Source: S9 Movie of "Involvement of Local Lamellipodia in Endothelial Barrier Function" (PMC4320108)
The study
The authors film cultured human umbilical vein endothelial cells (HUVEC) expressing fluorescent actin or VE-cadherin, before and after drug treatments, and compare movements at the cell edge and of actin fibers with measurements of endothelial barrier function.

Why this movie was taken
It tests a myosin II inhibitor. Both panels show live HUVEC expressing GFP-actin (grayscale; brighter means more GFP-actin), imaged by fluorescence microscopy at 37°C. Left: 100 µM (-)blebbistatin, the active enantiomer. Right: 100 µM (+)blebbistatin, the inactive enantiomer, as control. Drug is added at 30 min on the printed clock and not washed out; earlier frames are baseline. The clock runs from 0 to 70 min over 141 frames, about 0.5 min apart. Scale bar 20 µm in each panel. The study used confluent monolayers, but not every cell expresses GFP-actin, so dark areas may hold unlabelled cells. GFP can fade with repeated exposure, and display contrast was adjusted.

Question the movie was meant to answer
Does inhibiting myosin II change cell-edge activity or actin fibers in these cells, compared with the inactive enantiomer, and if so how and when?

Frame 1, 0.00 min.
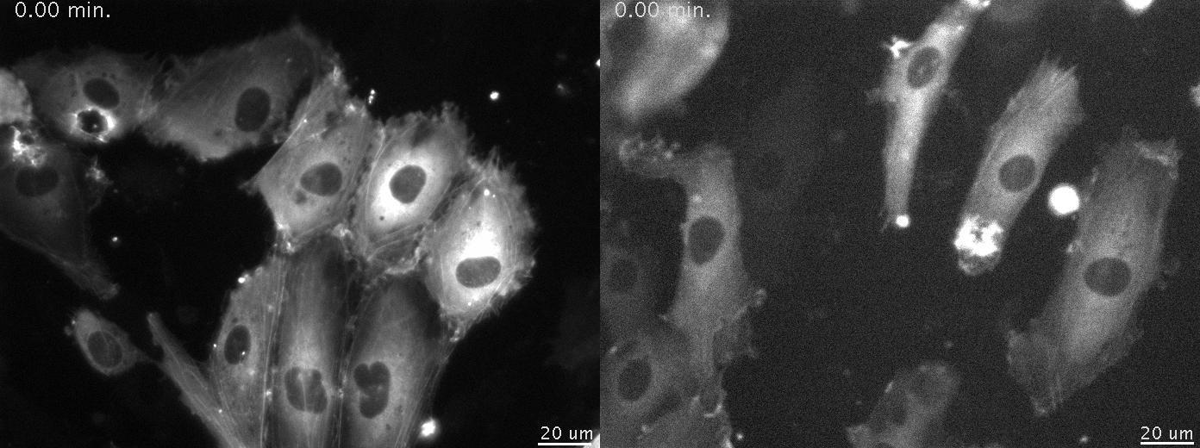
These endothelial cells line vessels as a sheet, and their barrier depends on actin doing two jobs. At the cell edge, actin polymerization pushes out thin lamellipodia that can overlap neighbours and cover gaps. In the cell body and along junctions, myosin II filaments pull on actin bundles, keeping stress fibers under tension and helping retract the edge. Blebbistatin's active enantiomer holds myosin II in a state that binds actin weakly, so the experiment will ask which structures and movements need that pulling. The inactive enantiomer controls for solvent, addition and illumination.

No drug is present yet. GFP-actin reports both filaments and unassembled subunits, so the diffuse glow in the cytoplasm is probably largely subunit pool, while nuclei stand out as darker ovals. In the cells due for active drug, fine fibers run along the cell bodies and borders, and outer edges are ruffled and spiky. Among the control cells, the elongated one in the close-up has parallel bundles running into a pointed, fringed end, consistent with tension on adhesions, and a dense actin-rich mass at its other end, perhaps ruffles or an aggregate. Labelled control cells are sparser, but unlabelled neighbours may fill the dark spaces. One frame cannot show which edges are advancing or retracting.

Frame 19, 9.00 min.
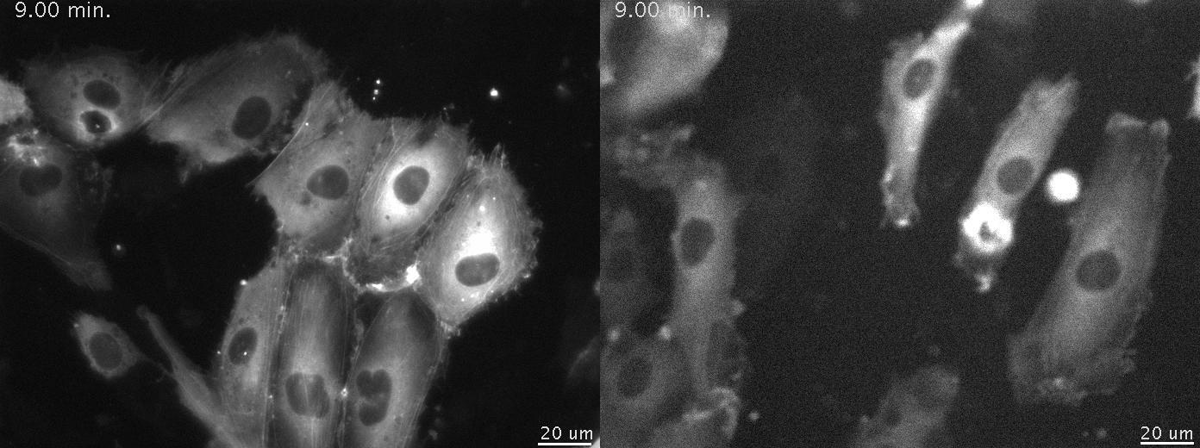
Before any drug, edges in both groups keep remodelling while cell bodies move only slowly, with most nuclei shifting about 1 to 4 µm over these 9 min, so most of the actin turnover here is local. Small protrusions and ruffles rise and fade over a minute or two, probably through bursts of Arp2/3-driven polymerization followed by retraction, to which myosin II may contribute. In the cells due for active drug, actin-rich ruffles repeatedly flare where the upper cells meet the elongated ones, strongly again at 9 min, while fine fibers persist along the cell bodies.

Among the controls, the large cell's pointed lower end becomes blunt and ruffled, and the slim cell's narrow tip broadens. The elongated cell's dense mass reorganizes from clumps into a ring by about 7.5 min, making an inert aggregate less likely; a circular dorsal ruffle or actin around a large vesicle could explain it. This spontaneous activity is the baseline that the drug effect must exceed.

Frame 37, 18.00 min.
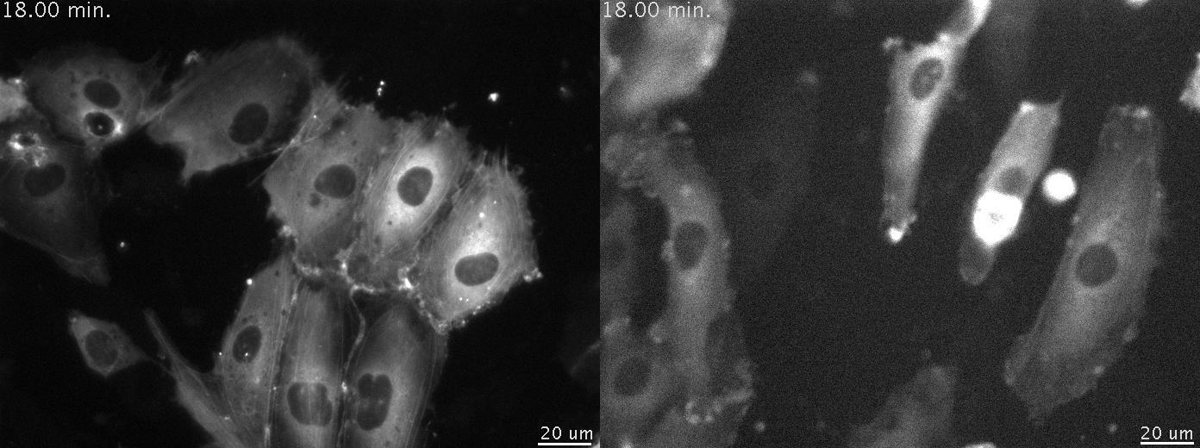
With no drug yet, these cells are still cycling between actin-driven protrusion and retraction, and several control ends now favour retraction. The large control cell carries a broad, ruffled lower end until about 13.5 min, then draws it into a smoother taper; the slim cell's tip spreads at 12 min and narrows again. The elongated cell's fringed upper end pulls back into a blunt, inward-curved edge between two corners, as expected if contractile actin, probably with myosin II, pulls between adhesions.

In that cell the actin ring thickens and its centre closes gradually, nearly filling by 18 min. A closing circular dorsal ruffle, which in other cells can end in macropinocytosis, fits, but actin filling in around a vesicle or local rounding remains possible, and the saturated signal hides its structure.

Among the cells awaiting active drug, junctional ruffles keep shifting and thin to bright lines by 18 min, but their turnover is as fast as before, so the edges are not quieting. Below them a dim wedge opens between the two elongated cells as their facing parts thin. Spontaneous retraction and thinning of this kind cannot by themselves later be credited to drug.

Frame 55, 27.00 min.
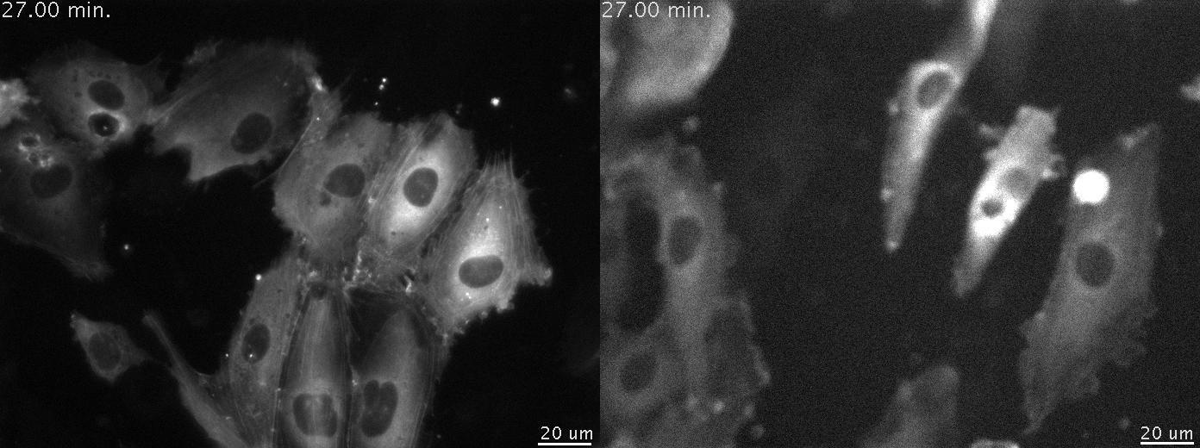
Still without drug, the control cells are moving protrusive activity from their ends to their flanks. The elongated cell ruffles at its lower tip around 21 to 24 min, then narrows it while several small actin-rich protrusions break out along its upper sides by 27 min. The slim cell's actin-rich tip briefly widens, then tapers and dims; the large cell narrows at both ends while its sides become scalloped. Local Rac-driven actin assembly, with myosin-assisted retraction elsewhere, could produce this, but neither is measured here.

The elongated cell's actin mass reopens around a dark centre from about 21 min. This weakens my earlier reading of a closing circular ruffle and favours actin or actin-rich cytoplasm around a persistent vacuole.

In the cells awaiting active drug, junctional ruffles strengthen around 21 to 22.5 min and then break into finer strands, while fibers persist. The two right-hand upper cells appear slightly more separated, so junction remodelling and edge retraction also belong to baseline.

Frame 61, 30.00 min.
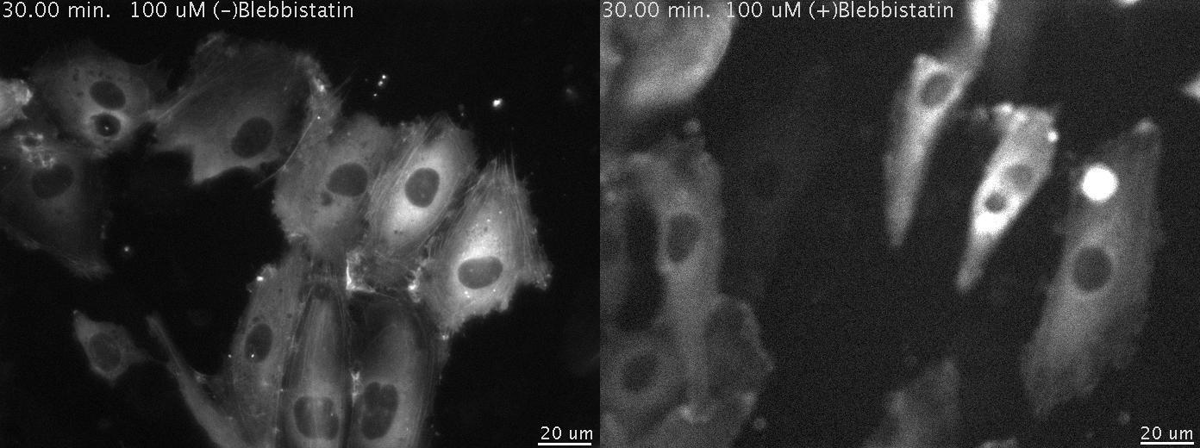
The drug arrives only at the end of this interval, so what leads up to it is the last of the baseline. The control elongated cell pushes rounded lobes from its upper flank at 27.5 to 28 min. They start dim, brighten by 28.5 to 29 min, then gather into small actin-rich knobs near its upper end, while the protrusion on the opposite flank withdraws. These could be ruffles folding back or blebs, which in other cells are inflated by myosin-driven pressure and then regain an actin cortex; the frames do not separate the two. The slim cell loses the small knobs along its side and grows a pointed corner beside its nucleus, and the large cell's scalloped sides become smoother.

Among the cells receiving active drug, one upper cell's free edge ruffles briefly around 28 to 28.5 min, and a bright junctional ruffle is present at 30 min. Fibers persist. Both resemble earlier bursts, so no response to myosin inhibition can be claimed yet.

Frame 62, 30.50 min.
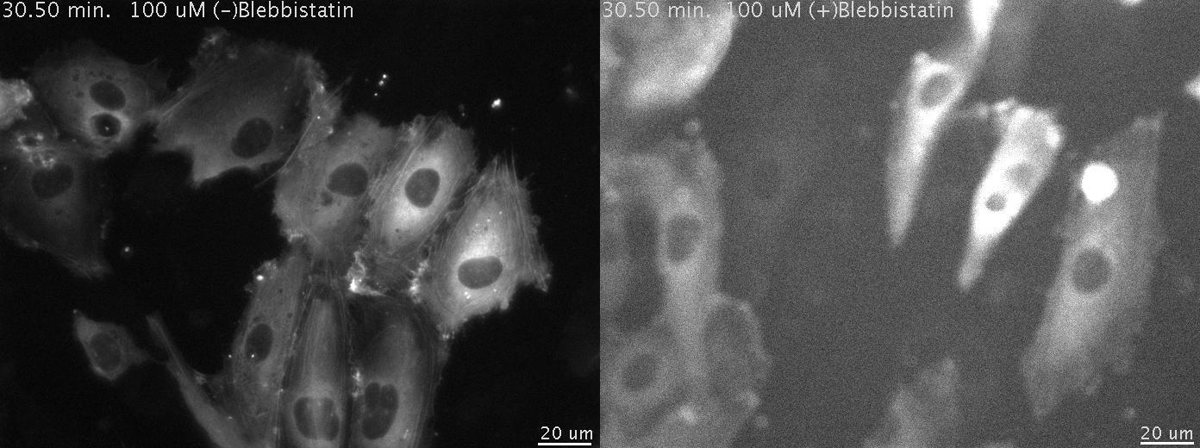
In the first half minute after addition, neither group shows a clear change in actin organization, which fits a drug that must still mix, enter cells and reach myosin II. The control cells keep their outlines, with the slim cell's taper and nucleus in place. Their apparent brightening is not actin assembly, because the cell-free space brightens by a similar amount; it is probably fluorescence from blebbistatin in the medium, which in other work is strongly fluorescent and precipitates above about 10 µM [PMC4886532], though an illumination or display change is possible. From here, control actin brightness cannot be compared directly with baseline.

The cells receiving active drug show no background rise yet, so the drug may not have reached them in quantity. Their fine fibers and spiky edges persist, and the junctional ruffle only shifts and spreads within its baseline range. Myosin-dependent tension may already be falling, but nothing here shows it.

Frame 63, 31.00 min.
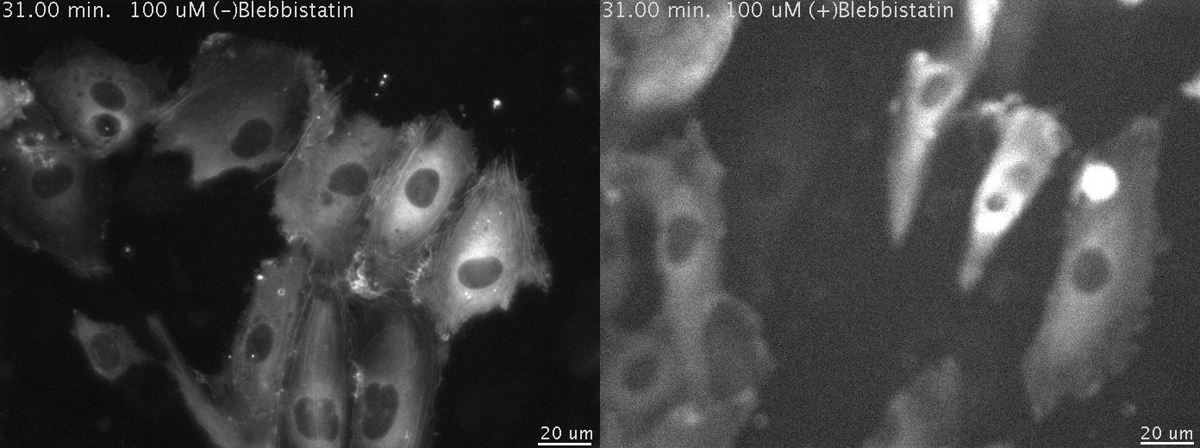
One minute after addition, neither group shows a clear cytoskeletal response, although drug has probably now reached both. Around the cells given active drug, the cell-free space and the cells begin to brighten together by a similar small amount, as fluorescent blebbistatin in the medium would cause; a display shift could do the same. In the control, the cell-free space dims part of the way back and the cells dim with it, as expected if a concentrated bolus is mixing into the medium, although recovering focus or illumination could contribute. Less haze probably also explains why the slim cell's small side knob and a bright patch below its nucleus stand out better; its taper, tip and nucleus stay in place, so these are not convincing new actin structures. The elongated cell keeps its blunt upper end and narrow lower tip.

In the cells given active drug, the junctional ruffle where the upper and elongated cells meet rearranges into looser, curled strands, as it did before drug. Fibers along the cell bodies and the spiky free edges persist. If myosin II is already being inhibited, its loss has not yet disassembled the bundles or visibly released the edges.

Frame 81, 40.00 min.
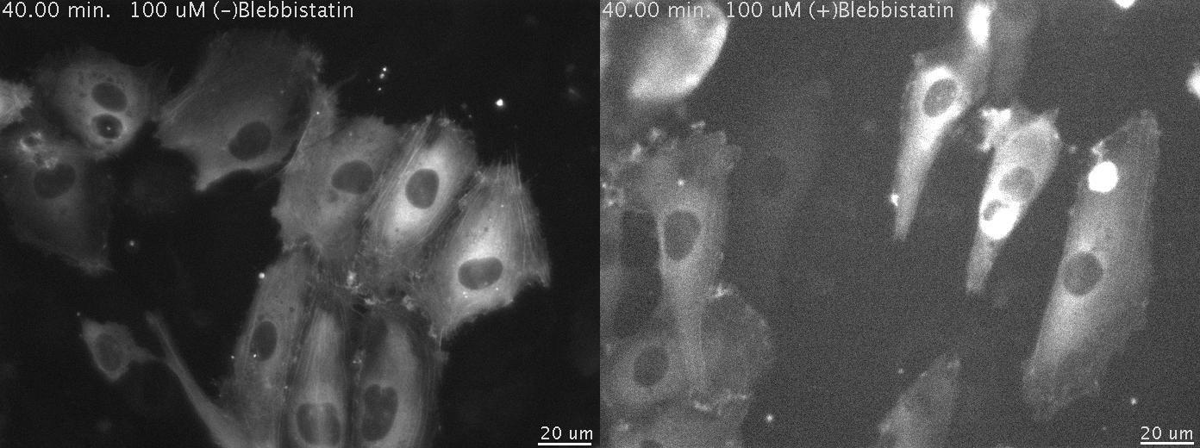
Within ten minutes of addition the actively treated cells hold their shapes but their edges are quieting. Actin remodelling along their edges falls to about two thirds of its pre-drug rate, first clearly in the left-hand cells by 35 to 37 min, whereas the control edges drop only slightly. Where upper and elongated cells meet, the ruffle opens into a broad, arc-edged sheet by 32.5 to 34 min, then breaks into small remnants by 37 to 40 min. Fibers and edge spikes persist. The cells had shown no such sustained decline before drug, so reduced renewal of protrusions under myosin II inhibition is a reasonable reading.

Control cells remain vigorous. The elongated cell's ruffling moves from its upper corner to the opposite flank at 34 to 35.5 min, then back by 37 min; its lower tip spreads briefly at 34 min. The small rounded cell beside it also throws out actin-rich loops, from about 31.5 min to beyond 36 min, so some strands between the two may be its own. Actin-rich material encroaches on the elongated cell's vacuole-like space, leaving a crescent. Neither addition nor solvent, then, stops protrusion. Control cells sharpen by about 31.5 min, so defocus contributed to the first haze, but the cell-free background stays raised in both groups, as drug fluorescence in the medium would keep it.

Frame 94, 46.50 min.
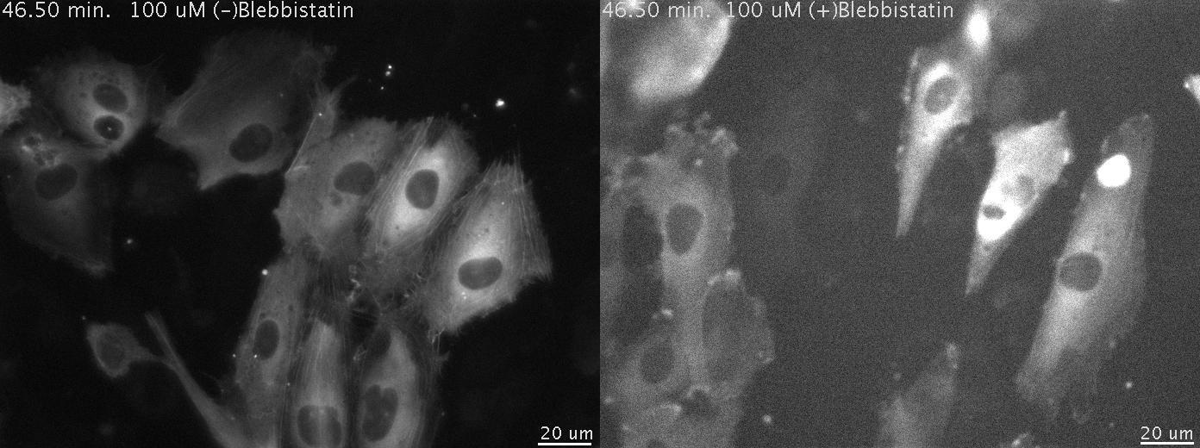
Sixteen minutes into treatment, the junction between the actively treated upper and elongated cells starts to come apart. Ruffles there still flare at 40 to 42 min, but once they fade, the thin lamella at the meeting point disappears, and by 46 to 46.5 min a small rounded dark space remains, roughly 25 to 40 µm², crossed by fine threads and edged by curled strands. Its floor approaches the level of cell-free regions, so it is probably a gap, although an unlabelled cell could lie there. Edge remodelling across this group is about half its pre-drug rate at 40 to 45 min, and the cell bodies, which had been drifting apart, have almost stopped moving. Lamellipodia that no longer refill a thinning contact could explain the opening. The cells are still spread, and fine fibers still cross them and end in spikes at free edges; crosslinkers and adhesions could probably hold these with reduced pulling, but tension is not measured here.

Control cells keep cycling. The elongated cell's upper-corner ruffle flattens by 43 min as actin-rich knobs break out along the opposite flank, then shrink. The slim cell throws out a brief side protrusion at 45.5 min. The elongated cell's vacuole-like space nearly fills at 41 to 42 min, then reopens, suggesting actin-rich cytoplasm shifting over or around it.

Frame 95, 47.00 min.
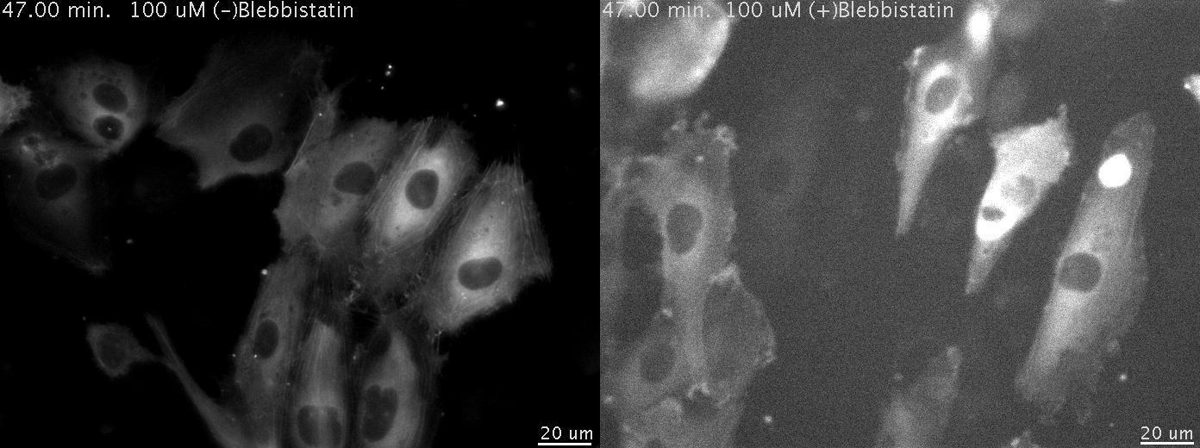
Over this half minute the new space between the actively treated upper and elongated cells stays open, its dark floor crossed by one or two fine threads and bordered by the shifting curled strands. No ruffle moves in to cover it. Elsewhere the cells keep their spread shape and actin bundles: straight fibers still run along the upper cells' flanks and toward the junction, and fine spikes still fringe the free edges. A short actin-rich fold just inside the edge of the upper cell nearest the left-hand group fades. Cytoplasm, fibers and the cell-free space darken together, which points to a display or illumination shift rather than filament loss, and makes the space look blacker than it did.

In the control, the slim and elongated cells hold their tapers and the vacuole-like space stays open, while small ruffles along the left-hand cluster's border continue to shift. Persistent bundles under active drug suggest that filament crosslinking and adhesion can probably outlast reduced motor activity, but the frames do not show how much tension remains.

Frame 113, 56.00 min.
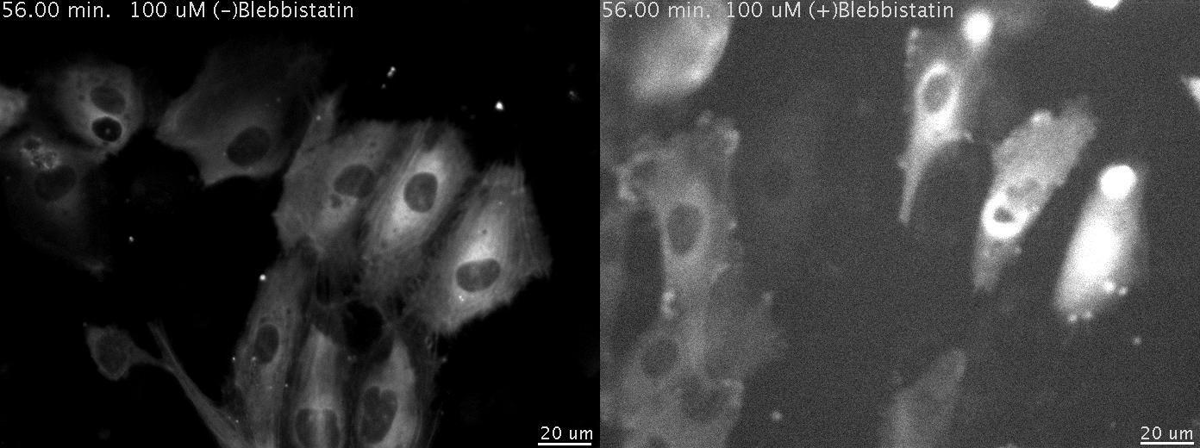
The control cells still contract strongly, and the large one now collapses. Its lower end thins from 48.5 min and then recoils about 23 µm between 49 and 49.5 min; its upper end draws in more slowly through 52 min. The cell's footprint falls by about a third and its cytoplasm brightens as the same material piles into a shorter, probably thicker body. Adhesions giving way under myosin II tension would explain such speed, though phototoxic stress or death is possible, since blebbistatin excited below 500 nm generates toxic products in other work [PMC4886532], and this is one cell. Its lower edge sends out fingered, actin-rich protrusions at 51 to 53 min, then withdraws them to knobs, leaving a fine strand like a retraction fiber. By 56 min thick cytoplasm, plus some defocus, hides its nucleus.

The elongated cell extends a side protrusion that seems to meet the slim cell by 51 min, then thins. Its vacuole-like space nearly fills at 53 min and reopens.

The actively treated cells show no comparable collapse, and their bundles and spikes persist. The space at their junction keeps growing, to roughly twice its 48 min area by 56 min, and a second, slit-like one opens beside it between taut threads. No ruffle refills either, and edge remodelling is now less than a third of its pre-drug rate.

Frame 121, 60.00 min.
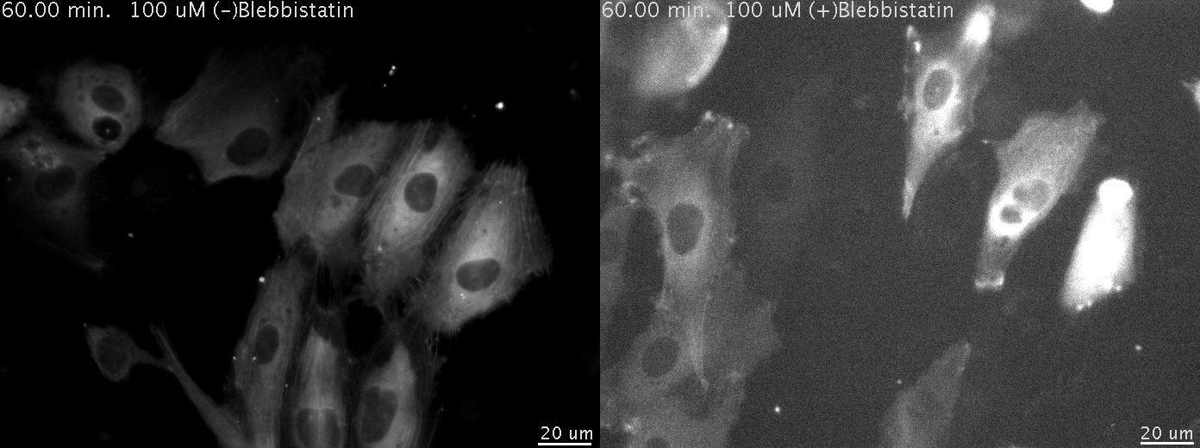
Thirty minutes after addition, the control elongated cell still moves its protrusive activity around its edge within minutes. Its upper-corner ruffle opens and spreads into a thin fringe by 57.5 min, while a looped sheet bulges from the flank facing the collapsed cell, reaches toward it at 58 min and is gone by 60 min. Meanwhile actin concentrates at the lower tip from 58 min and becomes a bright bar across a squared-off end. This is probably new polymerization at one edge as others retract, although sharper focus by 59.5 min exaggerates fine detail. The slim cell's side contact is drawn out to a beaded thread, perhaps a retraction fiber. The collapsed cell does not respread or fragment but keeps shrinking, so whether it is dying remains unclear.

In the actively treated cells fibers and edge spikes persist, but the two dark spaces at the junction go on enlarging without ruffles sweeping over them. The cell bodies stay almost still while this happens, so the spaces grow by withdrawal of thin edge material, not by the cells moving apart. Reduced myosin II activity thus appears compatible with lasting bundles here, while protrusion and its gap-covering role fail.

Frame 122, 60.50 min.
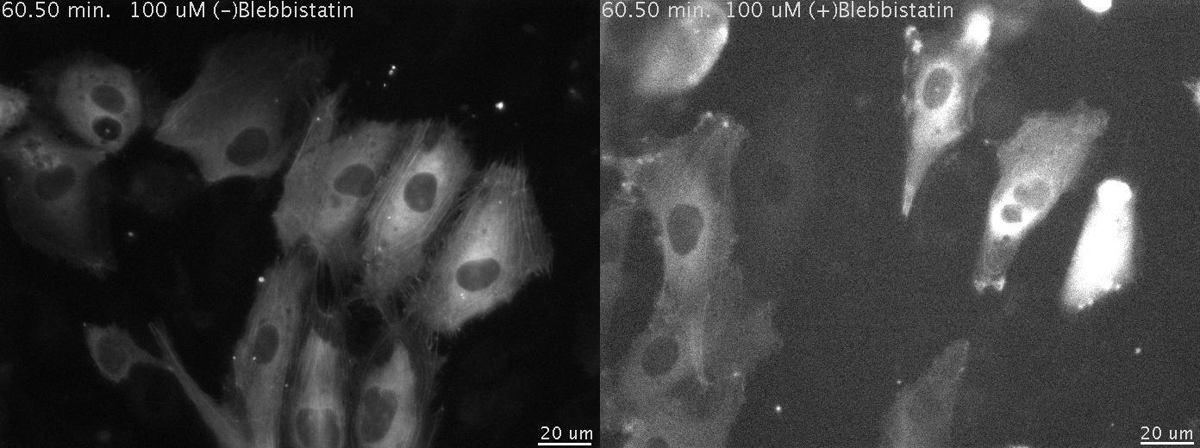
The actively treated cells keep their actin architecture over this half minute. Straight bundles still flank the nuclei, fine spikes still fringe facing edges, and thin arcs still border the dark spaces between upper and elongated cells, with no ruffle sweeping across them. These structures look clearer, but cytoplasm, nuclei and the surrounding space brighten together, so this is an illumination or display change rather than new filament assembly. Crosslinkers and adhesions could probably preserve this arrangement with myosin II inhibited.

The control elongated cell keeps reshaping its lower tip: the actin-rich bar resolves into two bright corners with a slightly inward-curved edge between them. Contractile actin pulling between two adhesions would produce this, as would local actin disassembly or retraction of a ruffle. The collapsed cell stays compact, without respreading or fragmenting.

